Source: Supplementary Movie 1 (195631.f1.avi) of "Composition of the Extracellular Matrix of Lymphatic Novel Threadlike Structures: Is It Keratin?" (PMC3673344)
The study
The authors look for so-called novel threadlike structures (NTSs, also called primo vessels or Bonghan ducts) inside lymphatic vessels of female New Zealand white rabbits, isolate them, and examine what their extracellular matrix is made of using fluorescent dyes, electron microscopy and proteomics.

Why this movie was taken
It is part of the first step, finding an NTS in the animal before isolation. A lymphatic vessel near the caudal vena cava, partly exposed and partly embedded in fat, is viewed in an anaesthetised rabbit (urethane or Zoletil) through a stereomicroscope with a contrast-enhancing optical method. This method was used in two rabbits; the other four received alcian blue. No fluorescent marker is described for this view, so colours are those of the tissue and lighting. Single panel; 45 frames. Frame interval and total time are not given, and no scale bar is visible in the frames supplied.

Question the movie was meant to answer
What can be seen inside the lymphatic vessel in the anaesthetised animal, and does its position change over time relative to the vessel?

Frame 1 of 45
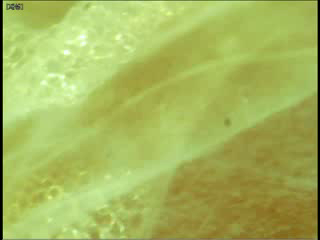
A collecting lymphatic beside the caudal vena cava carries clear, cell-poor lymph back toward the veins. In such vessels generally, a thin endothelial wall with smooth muscle contracts in segments, one-way valves prevent backflow, and breathing and neighbouring arterial pulses add outside pressure. Here the vessel crosses the field as a broad, translucent band between paler margins, its wall and lymph clear enough to show what lies within. Fat cells, visible as clustered rounded, glistening outlines, pack against both sides and partly cover it toward one end, while the reddish, finely streaked tissue beyond the other margin is probably muscle.

A slender pale strand runs lengthwise within the vessel's outline, well separated from both margins, sharpest along the exposed stretch and fading toward the fat-covered part. The authors' candidate is a novel threadlike structure, a proposed entity that is not generally accepted. With no stain, the contrast shows only that the strand scatters light differently from the lymph; a wall fold, a valve leaflet edge or a strand of clotted lymph could look similar.

The vessel appears open and lymph-filled, but one frame cannot show flow or contraction. The test is whether the strand shifts relative to the walls, as something loose in the lumen could, or moves only with them.

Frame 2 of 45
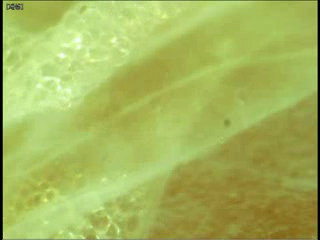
The tissue around the lymphatic is being carried together, probably by breathing or a neighbouring vessel's pulse. The fat lobules, both vessel margins and the marks on the wall slide along the vessel's axis toward the fat-covered end, and the exposed end goes almost as far as the fat. Only the streaked bed beyond the vessel lags, moving about half as far, so tissue layers are sliding over one another and camera drift alone is not the cause. The fat cells keep their arrangement, so they are passive passengers.

The strand does not follow the walls. Its middle stretch straightens and moves about 0.7 of a strand width closer to the muscle-side margin, opening the gap from the fat-side wall, while its exposed end stays in step with the walls beside it. This suggests that the middle is not fixed to the near wall and can flex in the lymph, although a single step cannot exclude a depth effect or a loose wall fold.

The vessel does not narrow, so nothing here indicates a contraction of its own muscle.

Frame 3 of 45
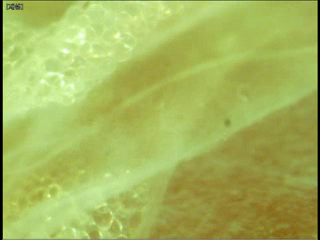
The tissue swings back, and the strand bows again with it. Fat lobules, both lymphatic margins and the small reflective points on the wall shift together toward the exposed end and slightly toward the fat side, undoing the previous lengthwise displacement. A back-and-forth cycle like this fits breathing or pulsation pushing on the tissue better than steady drift, although three frames without a time scale cannot give its rate or separate the two.

The strand's middle goes the same way but clearly farther than the walls, arching toward the fat-side wall by about half a strand width beyond their shared motion. Its exposed end stays nearly in step with the wall beside it. This repeats, in reverse, the straightening of the previous step and supports a strand whose middle can flex, although a loose wall fold could behave the same way.

Lumen width is unchanged, so the lymphatic shows no contraction. The dark speck stays put while the tissue moves past, so it is probably on the optics and not a cell in the lymph.

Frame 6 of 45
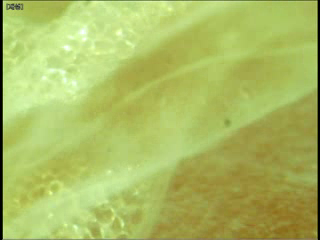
The lymphatic and its fat keep rocking passively, and the strand straightens and bows with them. After a small further move toward the exposed end (frame 4), the fat lobules and both vessel margins swing toward the fat-covered end (frame 5), then reverse in a larger step toward the exposed end and the fat side. Repeated reversals strengthen the case for breathing or a transmitted pulse over drift. The movement declines only slightly from the fat to the muscle-side margin but drops by about half in the streaked bed beyond, as if the vessel slides over that tissue.

The strand's middle flattens at the outward extreme and then arches toward the fat-side wall about 0.7 of a strand width farther than the walls move, ending more bowed than before. Its exposed end stays close to the wall's own motion, tipping slightly the other way. That difference along one strand supports flexing of its middle in the lymph, although a flexible fold of the wall might bend the same way.

The margins do not close in together, so I see no lymphatic contraction.

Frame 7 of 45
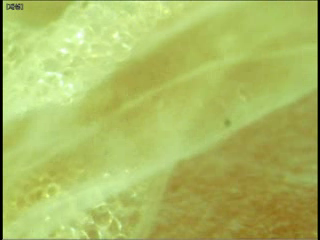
The strand again crosses the lumen more than the walls do, so its middle is not rigidly fixed to the fat-side wall. The tissue has reversed: fat lobules and both walls, including marks near the exposed end, slide together toward the fat-covered end, mostly lengthwise. Over the same interval, the strand's bowed middle flattens and moves toward the muscle-side margin by about three quarters of its own width, widening its gap from the fat-side wall, which barely moves sideways there. The strand's exposed end stays close to its wall, so the bend opens between the two.

The streaked bed moves only about a third as far as the fat, whereas the walls of this segment keep nearly the same length. Sliding of the vessel over that bed may therefore be what pulls on the strand; a gently slack thread would need very little lengthening to straighten. The fat below the vessel also sharpens slightly, so depth may change, and a flexible wall fold is not excluded. The margins do not converge, so lymphatic contraction is an unlikely cause.

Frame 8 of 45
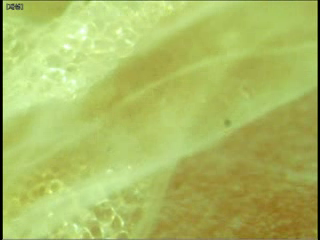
The outside push reverses, and the strand bows again, as a slack thread would when a pull on it eases. The fat cells and both walls return together toward the exposed end and the fat side, the exposed stretch almost as far as the rest. The strand's middle goes the same way but about half a strand width farther, curving back toward the fat-side wall and undoing roughly two thirds of the previous flattening. Its exposed end keeps close to the adjoining wall.

Bowing has now accompanied movement in this direction three times (frames 3, 6 and 8), with flattening in between, which strengthens the case for a flexible strand with some freedom in the lymph. The fat cells stay sharp or sharpen slightly this time, so a focus change alone explains the pattern poorly. The marks on the wall do not share the strand's extra shift, which makes tilt of the whole vessel less likely too, but a mobile wall fold remains possible. The lumen keeps its width, again without contraction.

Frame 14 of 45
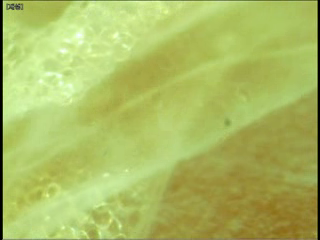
The flexing of the strand has become a repeated pattern: it straightens and bows again as the surrounding tissue rocks. It opens in two steps to nearly straight (frames 9 and 10), then bows, flattens, bows and flattens on successive frames 11–14. Fat cells and walls lie toward the fat-covered end whenever it is flat and toward the exposed end whenever it is bowed, finishing at the farthest outward position of this interval.

At each swing of frames 11–14 the middle crosses the lumen by about 0.4–0.7 of a strand width more than the walls, whereas the exposed end departs from them only slightly, in the opposite sense. The strand thus swings about a point within its exposed stretch, which fits passive movement of a compliant thread or loose wall fold better than a movement of its own. In the last swing the flattening goes with softer fat below the vessel, whereas earlier it went with sharper fat, so focus alone is a weak explanation.

Lumen width holds, without visible contraction. Reversals on nearly every frame favour a rhythmic push, but cannot separate breathing from pulse.

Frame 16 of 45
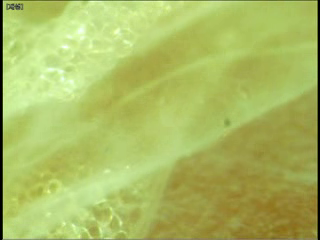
The strand completes another flatten-and-bow cycle, again following the push on the surrounding tissue. The fat cells and vessel walls first creep slightly farther toward the fat-covered end while the strand stays nearly straight. The tissue then swings back in one larger oblique step, toward the exposed end and also toward the fat side, and the strand's middle bows toward the fat-side wall.

During that step the middle travels across the vessel roughly two and a half times as far as the walls, an excess of about half a strand width, while its exposed end stays nearly with the adjoining wall. The strand is probably a compliant thread or fold, guided near the exposed end, that takes up slack as the pull on it eases. Because both margins and the fat move by similar amounts, uneven wall movement explains the bow poorly. The walls stay equally far apart, so contraction of the lymphatic is not driving it.

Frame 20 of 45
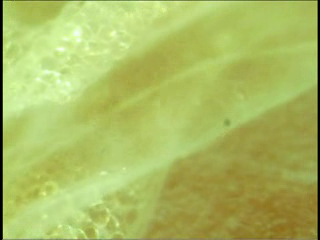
The strand shows that its change of shape is reversible: rocking straightens it, it bows back almost to its starting shape, and it is then straightened again. The fat cells and nearby walls are first carried toward the fat-covered end and stay there while the strand's middle lies flat (frames 17 and 18). They then return nearly to their earlier place as the strand arches toward the fat-side wall, before the same push flattens it once more.

At each reversal the middle crosses the lumen by about 0.6 of a strand width more than the walls' own motion explains. At the end it lies closer to the muscle-side margin, which has mostly slid lengthwise. The strand's position relative to the vessel therefore changes, with no sign that it is being swept along by lymph. That fits a flexible thread or fold guided near its exposed end.

The fat softens again as the strand flattens, so depth may change, but the walls and their marks do not share the crossing. The lumen does not visibly narrow, so the drive still looks external.

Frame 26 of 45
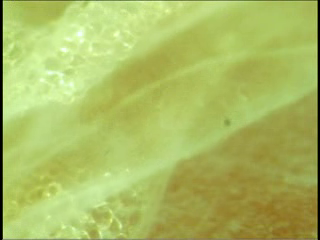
The strand ends this interval bowed, after the surrounding tissue has returned once (frame 21) and then rocked through two more outward-and-back excursions. When the fat cells and vessel walls are carried toward the fat-covered end, the strand's middle lies flatter, and when they return it arches toward the fat-side wall, only partway in frame 23. From frame 24 to 25 the tissue slides well farther outward, yet the already straight strand hardly moves, as if it had come taut or reached its limit. Simple depth parallax should have kept growing with the displacement.

In the last step the walls move almost purely lengthwise toward the exposed end, yet the middle crosses toward the fat side by about 0.7 of its own width. Near the exposed end the strand stays with the walls. Its shape therefore changes, and it is not just being carried along with the vessel. A slack thread guided near the exposed end would do this, as might a mobile wall fold.

A faint dark fleck over the vessel rocks with the wall, so it is probably attached tissue or debris and gives no evidence of lymph flow. Lumen width holds, so the drive still looks external.

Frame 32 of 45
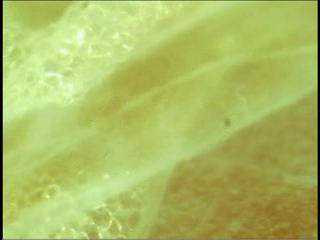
The strand keeps changing shape reversibly, and this interval ends with it straightened. The fat cells and adjoining wall are displaced and stay so for two frames, then swing back, out, back and out again. The strand flattens at each displacement and returns to nearly the same bow each time, so it shows no net travel and is not being carried off by lymph. While the tissue slips a little inward between the two displaced frames, the strand stays straight, again as if at a limit.

In the final swing the fat and its wall shift mainly lengthwise toward the fat-covered end and only a little toward the muscle side. The strand's middle crosses toward the muscle side about four times as far as the walls do, widening its gap from the fat-side wall, while its exposed end stays nearly with the wall. A mainly lengthwise push thus produces a crosswise movement of the strand, as expected if a compliant thread or fold is drawn straight.

The margins do not close together, giving no sign of lymphatic contraction.

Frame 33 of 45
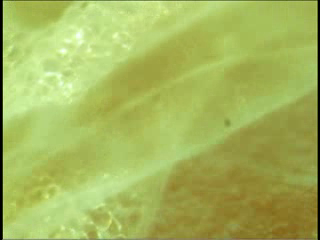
The surrounding tissue is paused near its displaced position, and the strand stays straightened with it. The fat cells creep only slightly farther toward the fat-covered end, and the muscle-side margin seems to shift a little toward the fat side. Across the lumen, the strand's middle moves by no more than these small tissue shifts and does not bow back.

The strand therefore shows no clear movement of its own while the tissue is nearly still, as expected if outside tension or tilt sets its shape; one such pause cannot rule out slow drift. It fits a partly held thread or wall fold equally well.

The strand looks fainter near its exposed end and the fat-side wall less crisp, but the image has become coarse and blocky, so neither indicates detachment or wall change. The margins remain about equally far apart, with no measurable contraction.

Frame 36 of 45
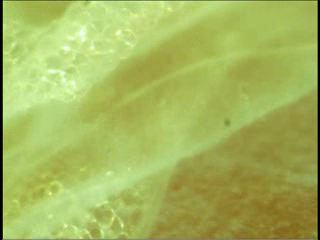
The pause ends and the strand springs back to its bow as soon as the push on the tissue reverses. The fat cells and adjoining wall only jitter at first, and the strand stays nearly straight (frames 34 and 35). In one last, larger step they swing lengthwise toward the exposed end, with almost no sideways movement, and the strand's middle arches toward the fat-side wall into one of its deepest bows.

The middle crosses the lumen by roughly three quarters of a strand width more than the walls' own motion explains, while its exposed end stays close to the adjoining wall. Stillness followed by simultaneous movement supports an outside pull setting its shape, with a compliant thread or fold probably guided near its exposed end. The fat also sharpens at this step, partly because the picture is less blocky, but a focus change does not by itself move one structure across a lumen whose walls and surface marks keep their places.

The exposed stretch is distinct again and continuous, confirming that its fading in frame 33 was not detachment. The margins stay equally far apart, with no visible contraction.

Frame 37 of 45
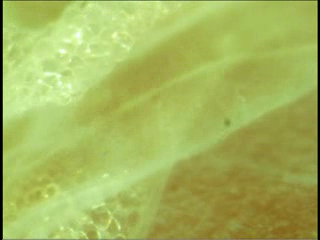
The strand is straightened again as the outside push carries the fat cells and both walls back toward the fat-covered end, undoing the bow it regained at frame 36. This tissue slides almost along the vessel's axis, so neither margin gains much sideways displacement. The strand's middle nevertheless moves toward the muscle-side margin by about three quarters of its own width, widening the gap from the fat-side wall, while its exposed end stays in step with the wall.

The strand was straight in frames 35 and 37, so the full bow lasted less than two frame intervals, and the strand gave it up as soon as the tissue was displaced. That fits a compliant thread or fold, probably guided near its exposed end, with its shape set from outside. The streaked bed moves less than half as far as the fat, so sliding between the vessel and its bed may supply the pull.

The small dark fleck again moves with the wall, giving no sign of lymph flow, and the margins do not converge as they would in a contraction.

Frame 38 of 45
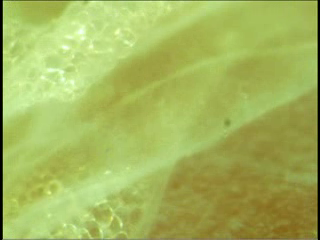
The strand goes partway back into its bow as the outside push reverses, undoing a little over half of the straightening of frame 37 within one frame interval. The fat cells, both vessel margins and the small dark fleck are carried together toward the exposed end and the fat side, by similar amounts and without rearranging. The strand's middle moves the same way but somewhat farther, arching toward the fat-side wall, while its exposed end keeps close to the adjoining wall.

The extra movement is only about half a strand width, and the bow is about half as deep as in frame 36. The bow is therefore graded, and the strand does not simply snap between two shapes; probably it gives up only as much straightness as the tissue's return allows. A compliant thread or fold still fits best. The fat cells stay about equally sharp, so a large focus change is unlikely.

The margins keep their spacing, so the lymphatic shows no contraction.

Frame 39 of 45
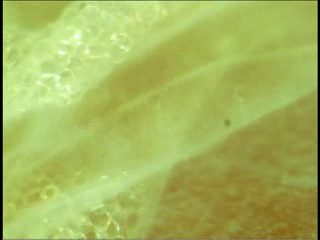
The strand straightens again as the outside push reverses, giving up the bow of frame 38 within one interval; because it was also straight at frame 37, that bow lasted less than two intervals. The fat cells, nearby walls and the small attached fleck are carried together by similar amounts, mainly lengthwise toward the fat-covered end and partly toward the muscle side, without rearranging. The strand's middle crosses toward the muscle side by roughly half a strand width beyond this shared motion, widening its gap from the fat-side wall. Its exposed end moves less.

A compliant thread or fold, probably guided near its exposed end and drawn straight from outside, still fits. The tissue swings farther in this step than in the one that made the bow, yet the strand crosses by the same amount and stops at its usual straight shape, as a thread that has come taut would.

The strand stays continuous, and the margins keep their spacing, with no visible lymphatic contraction.

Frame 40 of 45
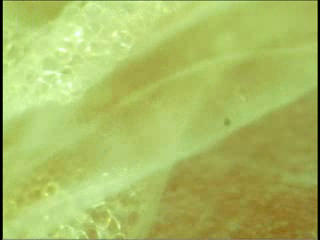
The strand bows partway as the outside push reverses once more. The fat cells on both sides, the fine points on the muscle-side wall and the attached fleck all move together toward the exposed end and the fat side, but only about half as far as in the larger swings. The strand's middle goes the same way by a little under half a strand width more, arching toward the fat-side wall less than halfway to the depth of frame 36, while its exposed end stays in step with the walls. A smaller return gives a shallower bow, which again ties the strand's shape to the tissue's position. The picture is blocky, so the small excess is approximate.

The strand has now alternated bowed and straight for five consecutive frames (36–40), always in step with the tissue, after being nearly still around frame 33. Such switching between rapid reversals and a pause could come from an irregular push, or from a steady rhythm sampled too sparsely, so breathing and pulse remain inseparable. Either way, a passive thread or fold still fits. The margins keep their spacing, with no sign of lymphatic contraction.

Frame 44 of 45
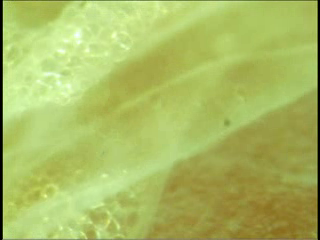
The strand first deepens its bow as the tissue keeps returning toward the exposed end (frame 41), then straightens, bows and straightens again as the fat cells and walls swing toward the fat-covered end, back and out once more. The second returning step interrupts the strict alternation of frames 36–40, and the strand follows it instead of reversing by itself. An outside push, not an internal rhythm, therefore probably sets its shape.

In each of the last three swings the middle crosses the lumen by about two thirds of a strand width more than the walls do, while its exposed end stays in step with them. Compared with frame 40, the fat and both margins have moved only slightly, but the middle lies nearly half a strand width closer to the muscle side. Over the same frames the vessel has slipped a little farther over the streaked bed, so sliding between these layers may matter more to the strand than where the vessel lies.

The strand remains continuous and shows no net travel, and the attached fleck follows the wall. The margins do not converge, so there is still no evidence of lymph flow or contraction. A compliant, partly held thread or wall fold fits equally well.

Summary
A collecting lymphatic beside the caudal vena cava lies partly in fat, with a slender pale strand running lengthwise inside its outline (frame 1). Breathing or a neighbouring pulse probably rocks the tissue. Fat cells and both walls slide together, mainly along the vessel, toward the fat-covered end and back; the exposed end moves nearly as far as the rest, and only the streaked bed beyond lags, by about half.

The strand's middle lies straighter at outward displacements (frames 2, 7, 37, 44) and bows toward the fat-side wall on return (frames 3, 8, 26, 36). It crosses about 0.4–0.8 of a strand width beyond the walls' motion in most swings. The bow varies in depth, but the straight shape is nearly the same each time, even when the tissue moves farther (frames 24–25). Around frames 32–35 tissue and strand both paused; in frames 36–40 they alternated every frame.

The strand stayed continuous and was not carried along the vessel. No lymph flow or contraction was visible. The frame interval is unknown, so frame numbers cannot give a rate.

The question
Yes, within limits. A single, continuous pale strand is visible within the vessel's outline, clearest along its exposed stretch. Its middle changes position relative to the walls from frame 2 onward, repeatedly and reversibly, whereas its exposed end stays nearly in step with them, tipping slightly the other way. The strand swings about a point in the exposed stretch; toward the fat it fades from view while still moving.

The vessel's margins and surface marks do not share this shift, and it stops growing once the strand is straight, so whole-vessel tilt or depth parallax is an unlikely main cause. The movie favours a flexible structure free along its middle. It cannot show how either end is attached, or distinguish an NTS from clotted lymph, a valve edge or a mobile wall fold. Published descriptions of such strands also disagree: some call them mobile and floating (PMC4791497), others adherent to the lymph vessel (PMC3703348).

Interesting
1. The strand's shape follows how far the vessel has slid over the streaked bed more closely than where the vessel lies, and it reaches a limit when straight. I am confident of the link, less of its cause: a slack thread coming taut would do this. Depth-resolved imaging, such as optical coherence tomography, followed by serial sections could locate attachments and reveal a valve or fold.

2. The lymphatic rocked repeatedly while its width stayed constant to about one percent. External pressure may dominate here, or anaesthesia may suppress the vessel's own pumping. I am confident that no large contraction appears in these frames, but not about slower ones. Longer timed recording of diameter with ventilation and ECG, including a brief ventilator pause, would separate breathing, pulse and intrinsic contraction.

3. Beneath the rapid rocking the whole view wandered slowly across the vessel, toward the fat side until about frame 19 and then partly back. The streaked bed shared this wander fully, although it lagged in the rapid rocking, so it is probably movement of the animal or stage, or a slow breath, and not creep of the lymphatic. My confidence in its source is low. Fixed reference marks with a breathing trace would test it.

